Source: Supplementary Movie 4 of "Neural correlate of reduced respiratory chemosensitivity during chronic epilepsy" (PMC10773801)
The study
The authors induce status epilepticus in adult male C57BL/6J mice with kainic acid (KA) injected into the hippocampus. Over the following weeks they image brainstem neurons through an implanted GRIN lens and head-mounted miniature microscope, and measure breathing.

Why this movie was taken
About 8 weeks after status epilepticus, a freely behaving mouse received 0.05 µg KA, one sixth of the original dose. Neurons of the retrotrapezoid nucleus (RTN, a brainstem nucleus that senses CO2) express the calcium sensor GCaMP6s (synapsin promoter; brighter when calcium rises). Right: motion-corrected fluorescence, greyscale, with coloured outlines around selected cell bodies. Upper left: calcium traces of those cells in matching colours. Lower left: EEG (white). Traces are drawn in full throughout; an orange cursor marks the current time. Axes run from 0 to about 900, apparently seconds. Playback 8x; no scale bar.

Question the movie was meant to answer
How does RTN neuron activity relate to the EEG after this KA dose?

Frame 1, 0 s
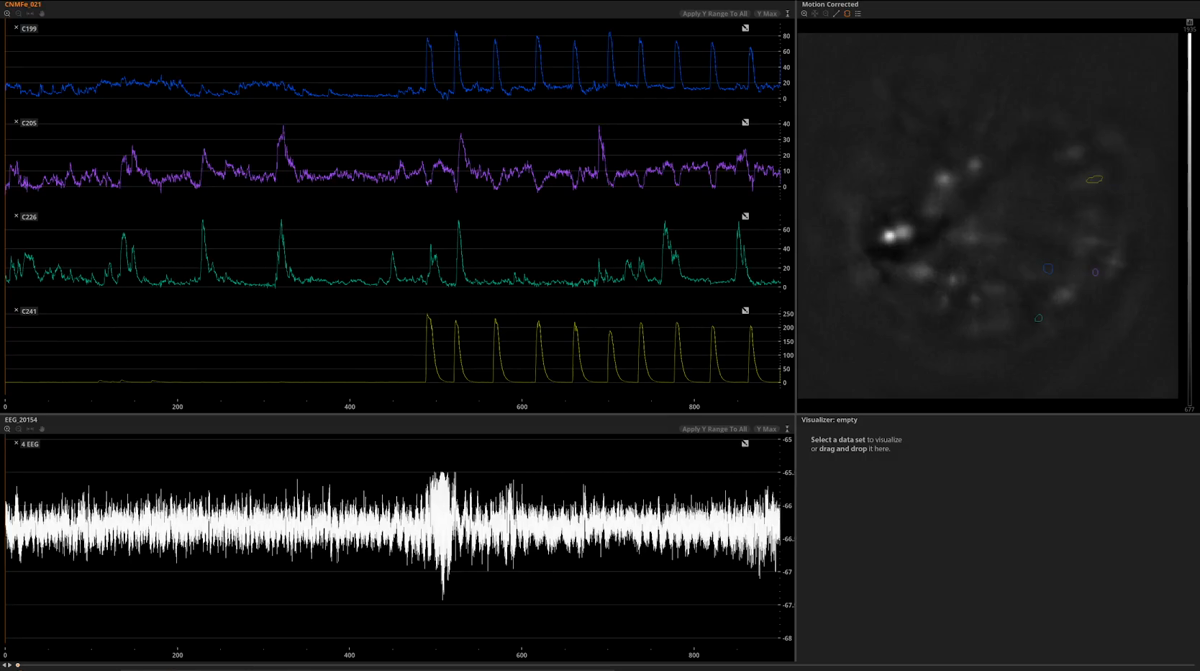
The retrotrapezoid nucleus (RTN) is a small cluster on the ventral medullary surface. From other work, its Phox2b/Atoh1 neurons are excited by CO2 and acidity and can entrain the respiratory rhythm (PMC4429526), while active expiration is assigned mainly to the neighbouring lateral parafacial region (PMC9643001). The synapsin promoter labels neurons in general, and in awake mice RTN neurons imaged this way include graded, adapting, CO2-inhibited, sniff-related and unresponsive cells (PMC9643001), so the outlined cells need not be chemosensitive. KA opens kainate-type glutamate receptors and excites hippocampal circuits; any effect on the RTN probably arrives through polysynaptic pathways or through altered breathing and blood gases. The experiment asks whether a small dose, given to an already epileptic brain, makes RTN activity follow seizure discharge.

At the start, the network is in a low-activity, uncoordinated state. The EEG shows moderate, steady amplitude with no seizure-like discharge. C241 is flat and its outlined soma is dark, C199 hovers just above baseline, and C226 makes small, irregular transients while C205 fluctuates weakly. A few unselected somata are bright, from higher resting calcium or simply stronger GCaMP expression.

Because the traces are drawn in full, they already show the outlined neurons behaving differently: C205 and C226 have transients throughout, whereas C199 and C241 have their large ones only late. They do not respond as a single population.

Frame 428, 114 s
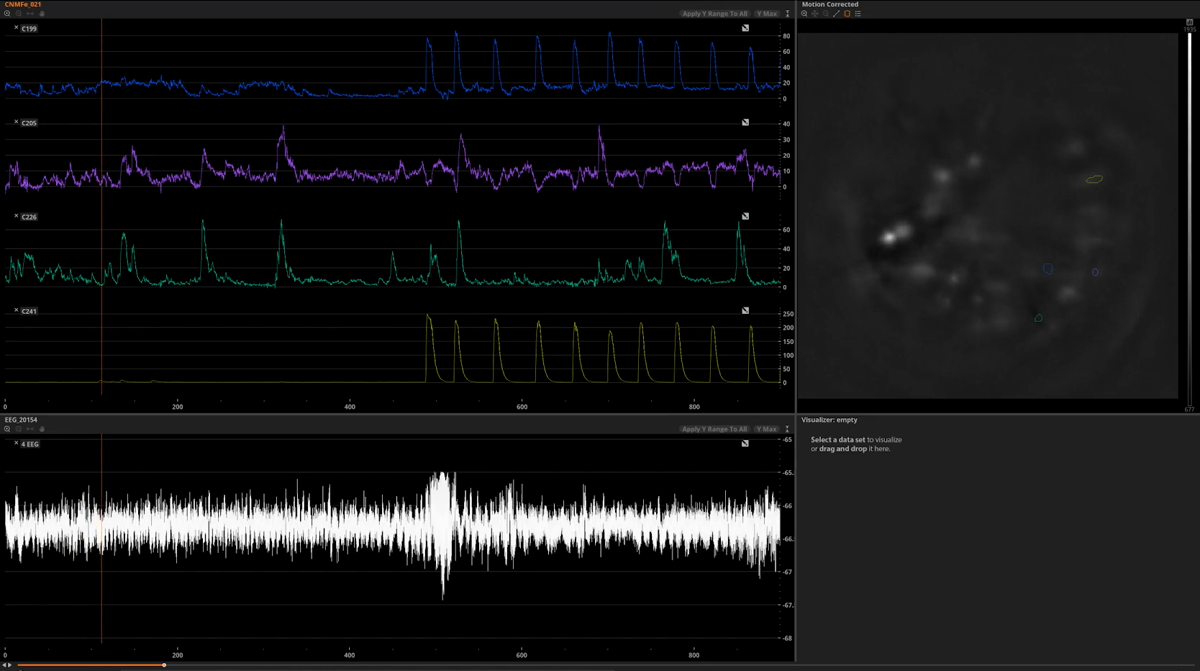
The RTN network stays in its desynchronised state through the first two minutes, with no sign yet that KA has recruited it. The EEG holds the same moderate amplitude, so this stretch serves as a within-animal reference. C226 is the most changeable cell: its cluster of modest transients in the first 40 s, probably brief spike bursts, subsides toward baseline by about 100 s without a matching EEG change. C205 keeps fluctuating at low amplitude. C199 steps up slightly between about 100 and 110 s, but the tissue under the lens begins to shift over the same seconds, so displacement explains the step at least as well as a small rise in tonic drive.

C241 stays essentially flat and its soma dark, apart from a trivial bump near 110 s. It may not be silent, since GCaMP6s can miss sparse spikes and steady firing gives a steady signal. The unselected bright somata also persist with little change, which fits high expression or sustained calcium better than brief bursts.

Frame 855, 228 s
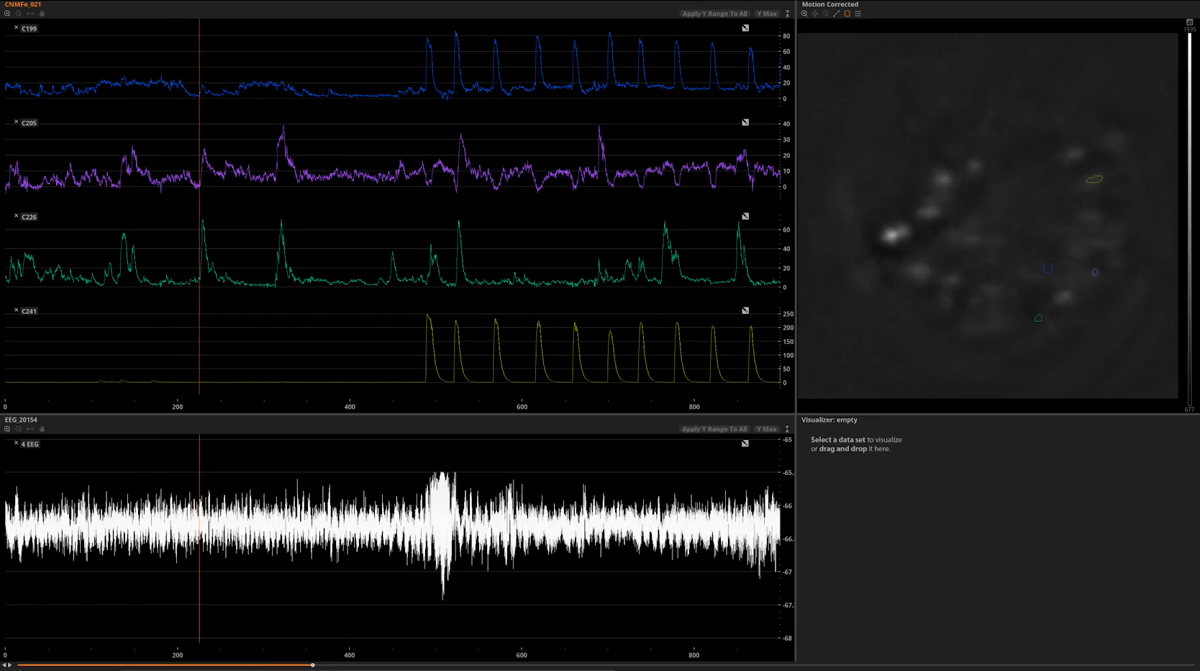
A small co-active group appears while the EEG stays at its moderate amplitude. At about 138 s C226 fires a large transient, C205 rises, and three unselected patches, one beside C241, one between C241 and C205 and one just below C205, brighten and fade with them. C226 and C205 fire again near 148 s, this time without a clear response in the patches, and at 228 s the group stands at the foot of another joint event. This qualifies my description of the network as desynchronised: part of the field shares intermittent input. The patches brighten without moving, which argues against motion. In awake mice some RTN-region neurons fire with sniffing, and none with sighs were found (PMC9643001), so bouts of sniffing, movement or arousal could be the source, but no breathing or behaviour is shown.

C199 makes only slight bumps with these events. It holds a low plateau until about 190 s and then sinks; the tissue is displaced for most of the plateau and returns as it ends, so brain movement explains it better than slow tonic input. C241 makes only tiny bumps, the one near 138 s perhaps spilling over from the patch beside it. None of this requires seizure activity.

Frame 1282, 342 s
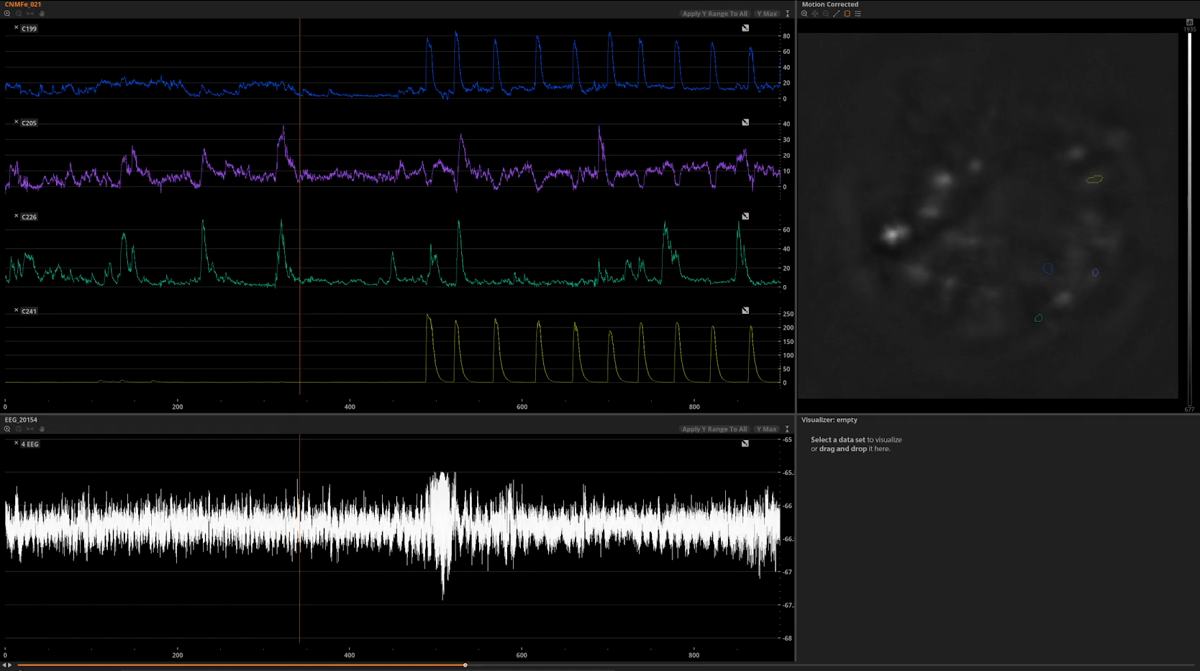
The co-active group keeps firing before any seizure-like discharge, which strengthens the case for shared input. C226 and C205 complete a joint transient near 230 s and fire another near 320 s, and both times the same unselected patches, beside C241, between C241 and C205 and just below C205, brighten with them, while the EEG keeps its moderate amplitude. C226 reaches about the same peak both times, whereas C205 responds more strongly the second time. That changing ratio fits cells weighting a common drive differently better than one cell's signal leaking into the other. Each transient rises within seconds and falls over several more, as expected if brief bursts end and calcium is cleared and unbinds from GCaMP6s. With the event near 138 s, the episodes come about 90 s apart, too few to establish a rhythm.

C199 makes only a small step at 230 s. It regains a low plateau from about 265 s and sinks again by 342 s, and the tissue is again slightly displaced during the plateau, so movement remains the simplest explanation. C241 stays flat.

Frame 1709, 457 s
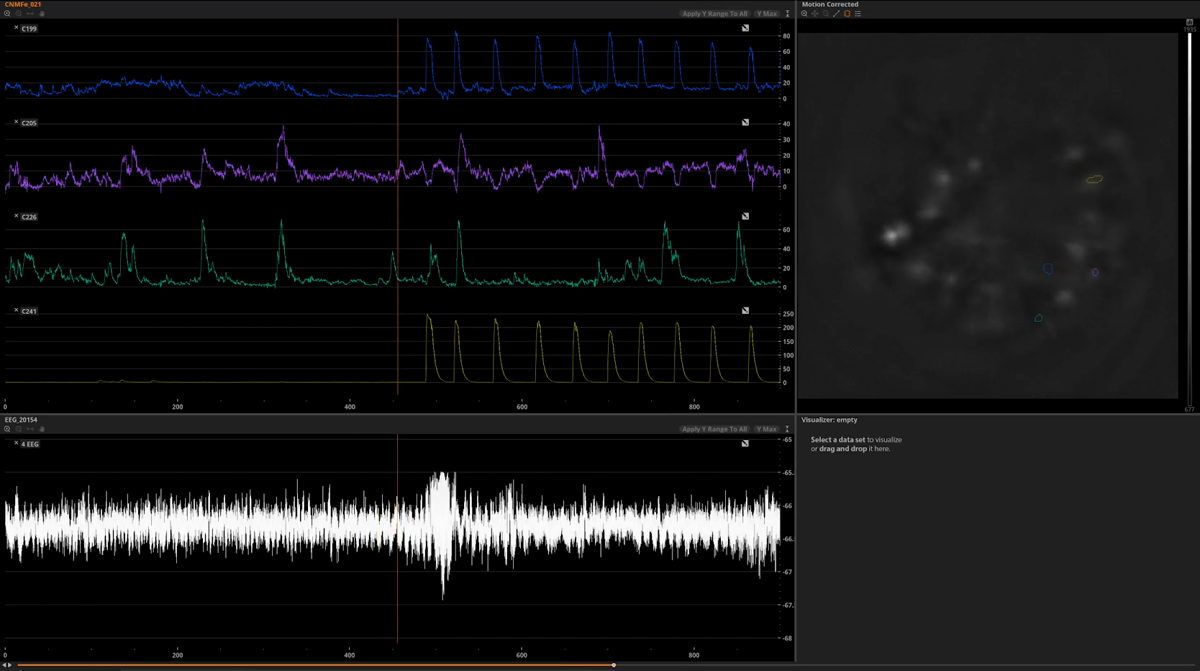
The RTN cells go through a quiet spell before the shared input returns, while the EEG still lacks the big burst. C205 and C226 stay near baseline for roughly 100 s, so the 90 s spacing I noted does not persist: no joint event comes near 410 s. Near 450 s C226 fires at about half its previous peak and the patches beside C241, between C241 and C205 and below C205 brighten with it, more weakly than before. C205 does not join until a small rise starting at 457 s, so members of the group can drop out and each cell probably also has its own drive.

An unselected soma between C199 and C241 flashes for about 3 s at 457 s. It made similar flashes within several seconds of the joint events near 230 and 320 s, so this looks like a brief burst loosely tied to the group and not a gradual rise in excitation.

C199 sinks to its lowest, flattest level from about 390 s and lifts slightly at 457 s. C241 remains flat.

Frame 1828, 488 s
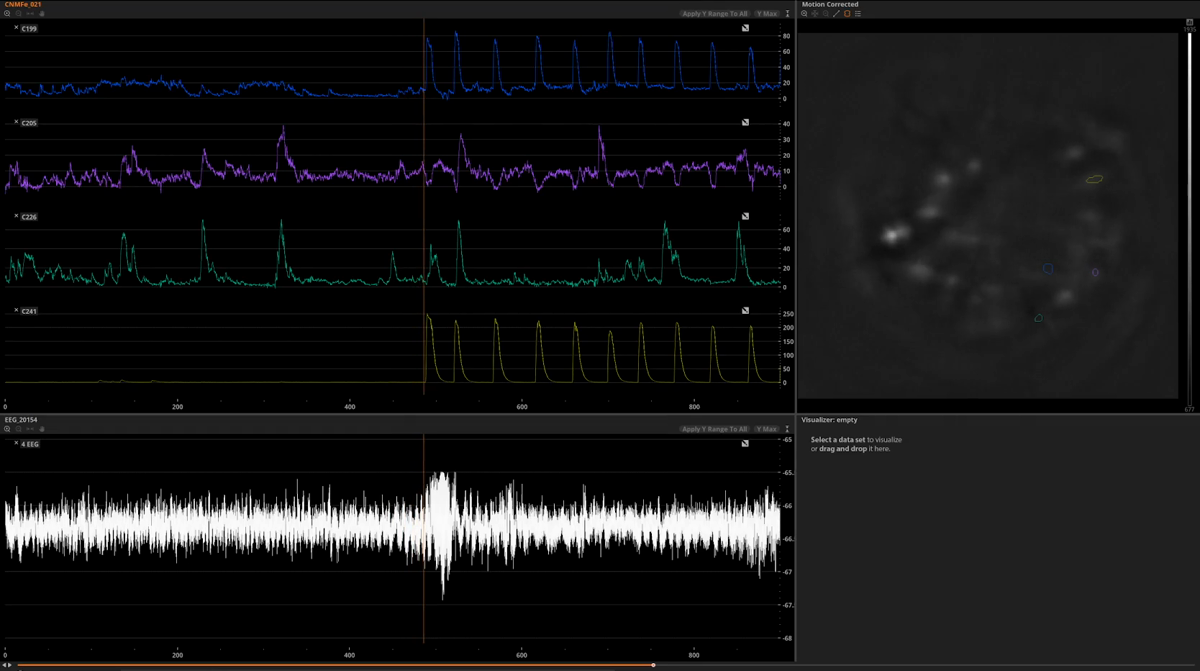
The RTN network is on the threshold of recruitment. At 488 s C241 is still flat and its soma dark, yet its trace climbs almost vertically just ahead, and the EEG has begun to rise above its earlier range over the last few seconds. With no visible ramp in C241, this looks like an abrupt switch, such as a strong synaptic volley or a voltage threshold being crossed, rather than slowly accumulating drive.

Other cells do give some warning. From about 482 s an unselected soma in the lower part of the left-hand cluster begins to brighten, and an elongated structure on the outer side of C241 brightens faintly. Both changes are small, but they coincide with the first EEG rise, so seizure-related drive may be reaching part of the field before C241 responds.

The outlined cells show less. C205 makes two small rises, near 458 and 484 s, no larger than its usual fluctuations, while C226 stays near baseline after its earlier transient. C199 holds slightly above its trough.

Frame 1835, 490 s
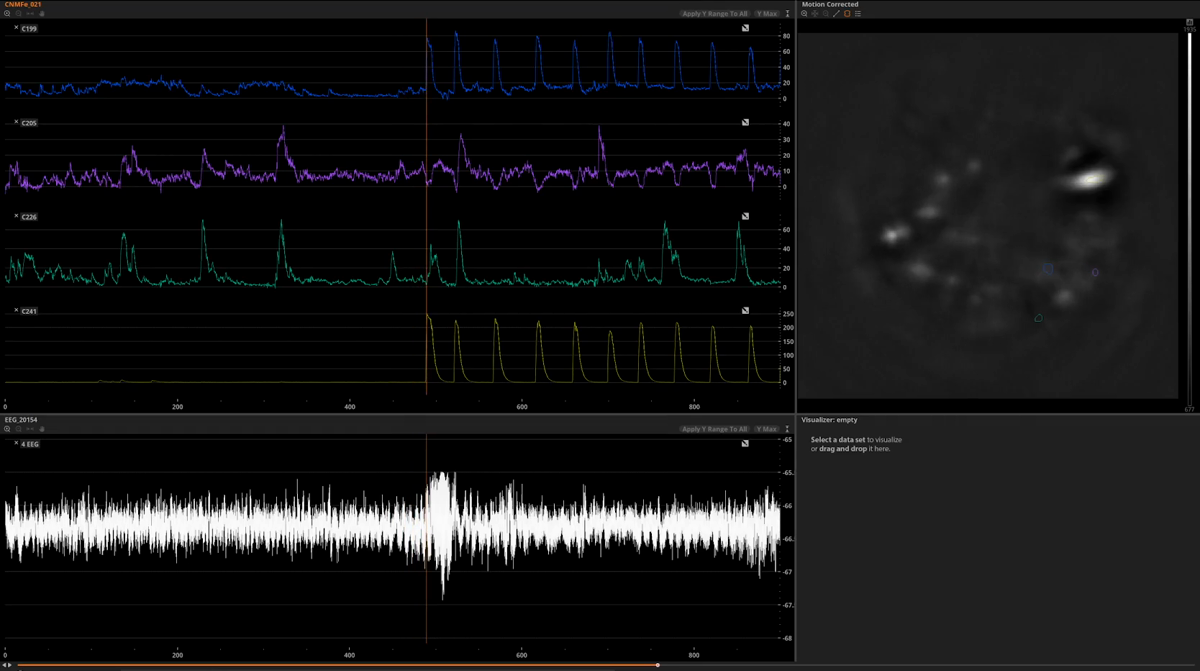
C241 switches on: it goes from dark at 489 s to the brightest cell in the field by 490 s, with its trace rising from baseline to about 250 units. A calcium load this large within a second or two fits an intense spike burst, probably with strong depolarisation opening voltage-gated calcium channels. This supports the abrupt switch I proposed. The glow extends beyond the outlined soma, so proximal processes, adjacent neuropil or scattered light may contribute; the dark flanks probably come from background filtering and should not be read as inhibition.

C241 does not fire alone. C199's soma brightens weakly but in the same step, together with several unselected spots around it, including the soma below it. These are separate spots well away from C241, which argues for a co-active group or for processes and inputs shared with C241 rather than a simple glare. The lower soma of the left-hand cluster also keeps brightening, more slowly. C226 remains dim, and most other bright somata keep their places and brightness, so this is not movement or a field-wide depolarising wave.

The EEG is only beginning to swell, so C241 ignites near burst onset and well before its maximum near 508 s. That timing fits shared or seizure-related drive, but does not show which region leads.

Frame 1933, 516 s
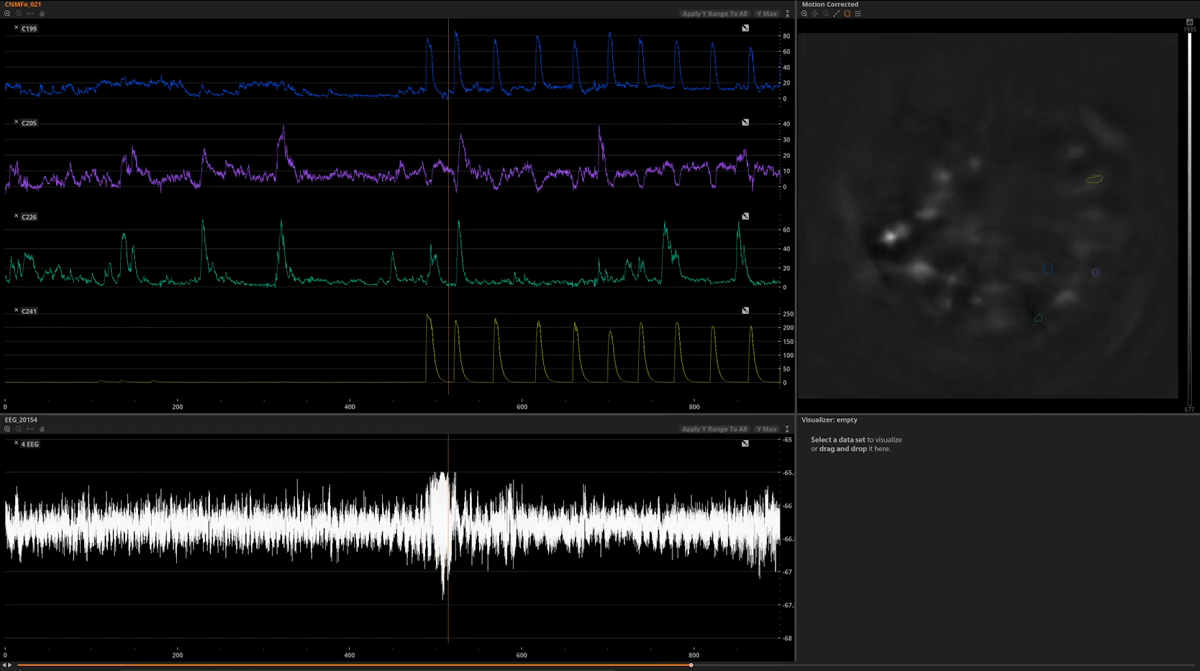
C241 stops its intense discharge while the EEG burst is still growing, so its calcium does not track EEG amplitude. The soma stays brilliant until about 495 s, fades by 499 s and is nearly dark by 503 s, before the EEG maximum near 508 s. Calcium falling over several seconds fits a sharp drop in spiking, followed by extrusion and unbinding from GCaMP6s. Calcium-activated potassium currents or synaptic inhibition could end the firing; depolarisation block is possible, but voltage is not measured.

Two unselected structures behave differently and stay active through the burst. The elongated structure outside C241 brightens from about 498 s, peaks near 510 s close to the EEG maximum, and ends brighter than at any time before the burst, so it is not merely unmasked by C241's halo. The lower soma of the left-hand cluster is strongly bright by 496 s and remains so to 516 s. Part of the RTN field is thus engaged for as long as the EEG burst lasts. Kainate seizures have been seen to raise RTN calcium in anaesthetised mice, in step with disturbed breathing (PMC9643001).

C199 falls with C241, slightly sooner. C226 makes a modest transient near 493 s, and C205 dips during C241's discharge and then recovers. Recruitment is uneven in timing as well as in place.

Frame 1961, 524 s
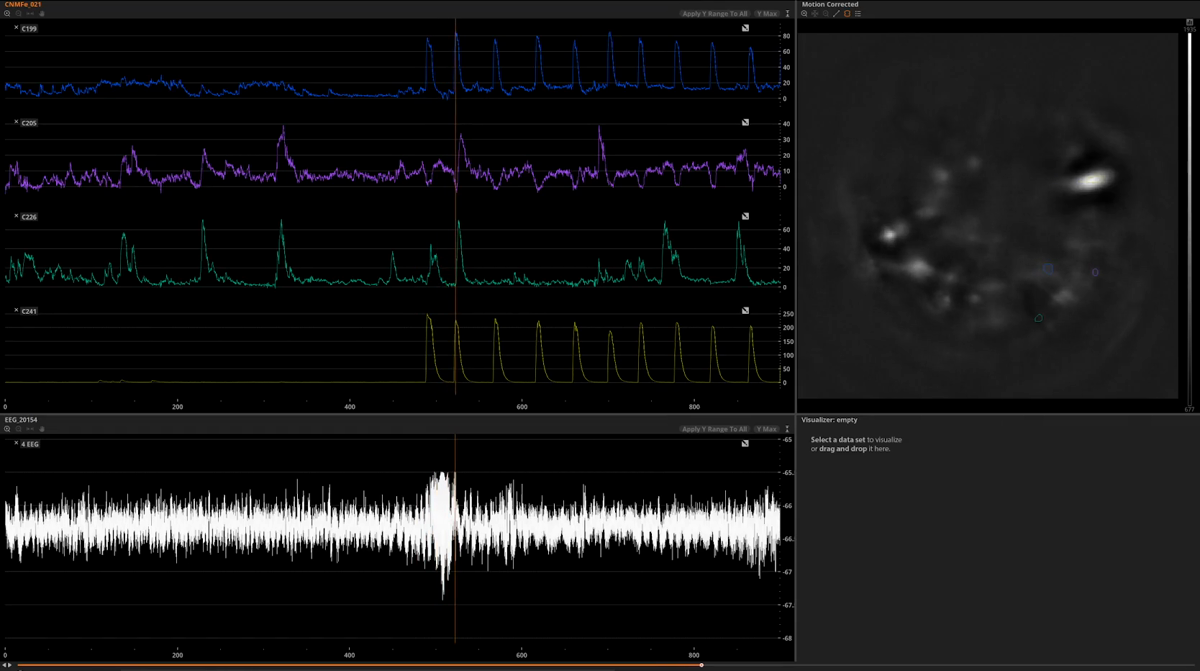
C241 fires again as the EEG burst ends, about 32 s after its first ignition. Its soma is dark at 521 s, lit by 523 s and brilliant at 524 s, with a trace peak only slightly below the first. This second all-or-none-looking rise supports a repeating mechanism and shows that large EEG amplitude is not needed for discharge. Recovery from calcium-activated potassium current or inhibition could set the pause, with renewed synaptic drive or intrinsic bursting probably restarting it; calcium imaging cannot separate these.

C199's soma and the spots around it brighten with C241 again. C205 sits in a trough and C226 is near baseline.

Activity in the left-hand cluster spreads and grows as the EEG wanes. Its lower soma, already bright, brightens further from about 516 s, and smaller somata below and beside it light up. The tissue shifts slightly near 524 s, but the brightening starts earlier and is too large for that shift. The elongated structure outside C241 does the opposite, fading with the EEG burst. Different RTN elements therefore follow different phases of the seizure.

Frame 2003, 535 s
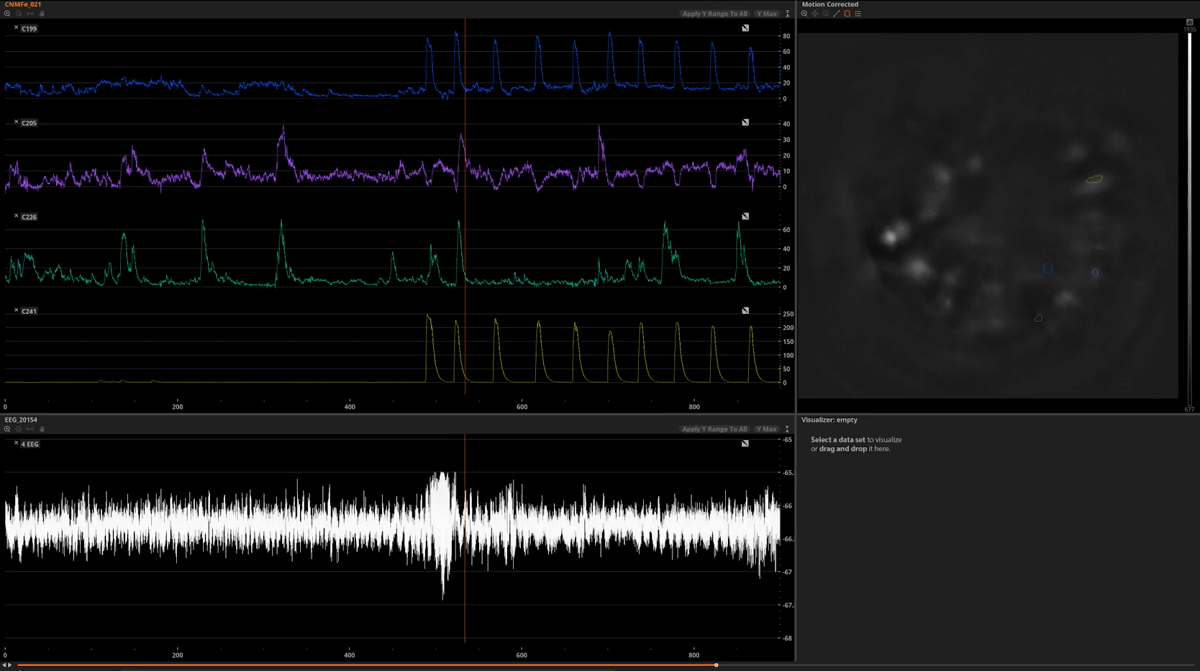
The RTN field reaches its widest recruitment so far just after the EEG burst, with EEG amplitude already back at or slightly below baseline. C226 brightens clearly near 526 s and C205 a few seconds later, the lower soma of the left-hand cluster peaks near 528 s, and a chain of spots linking the lower field to C205 lights up with them. By 535 s most of this has collapsed. A late surge like this could reflect a post-seizure change in breathing or blood gases, arousal, or seizure activity reaching the brainstem after it fades from the EEG; breathing is not shown. A slight tissue shift accompanies the surge but cannot produce so many local brightenings.

C241 ends its second discharge much as it ended the first. Its soma stays brilliant until about 528 s, fades from 530 s and is nearly dark by 535 s. The similar duration and decay suggest a stereotyped burst that terminates itself, probably through calcium-activated potassium current or feedback inhibition, although patterned synaptic input could do the same.

C226 and C205 peak after C241's steep rise, so common drive could reach these cells with different delays or C241's network could recruit them.

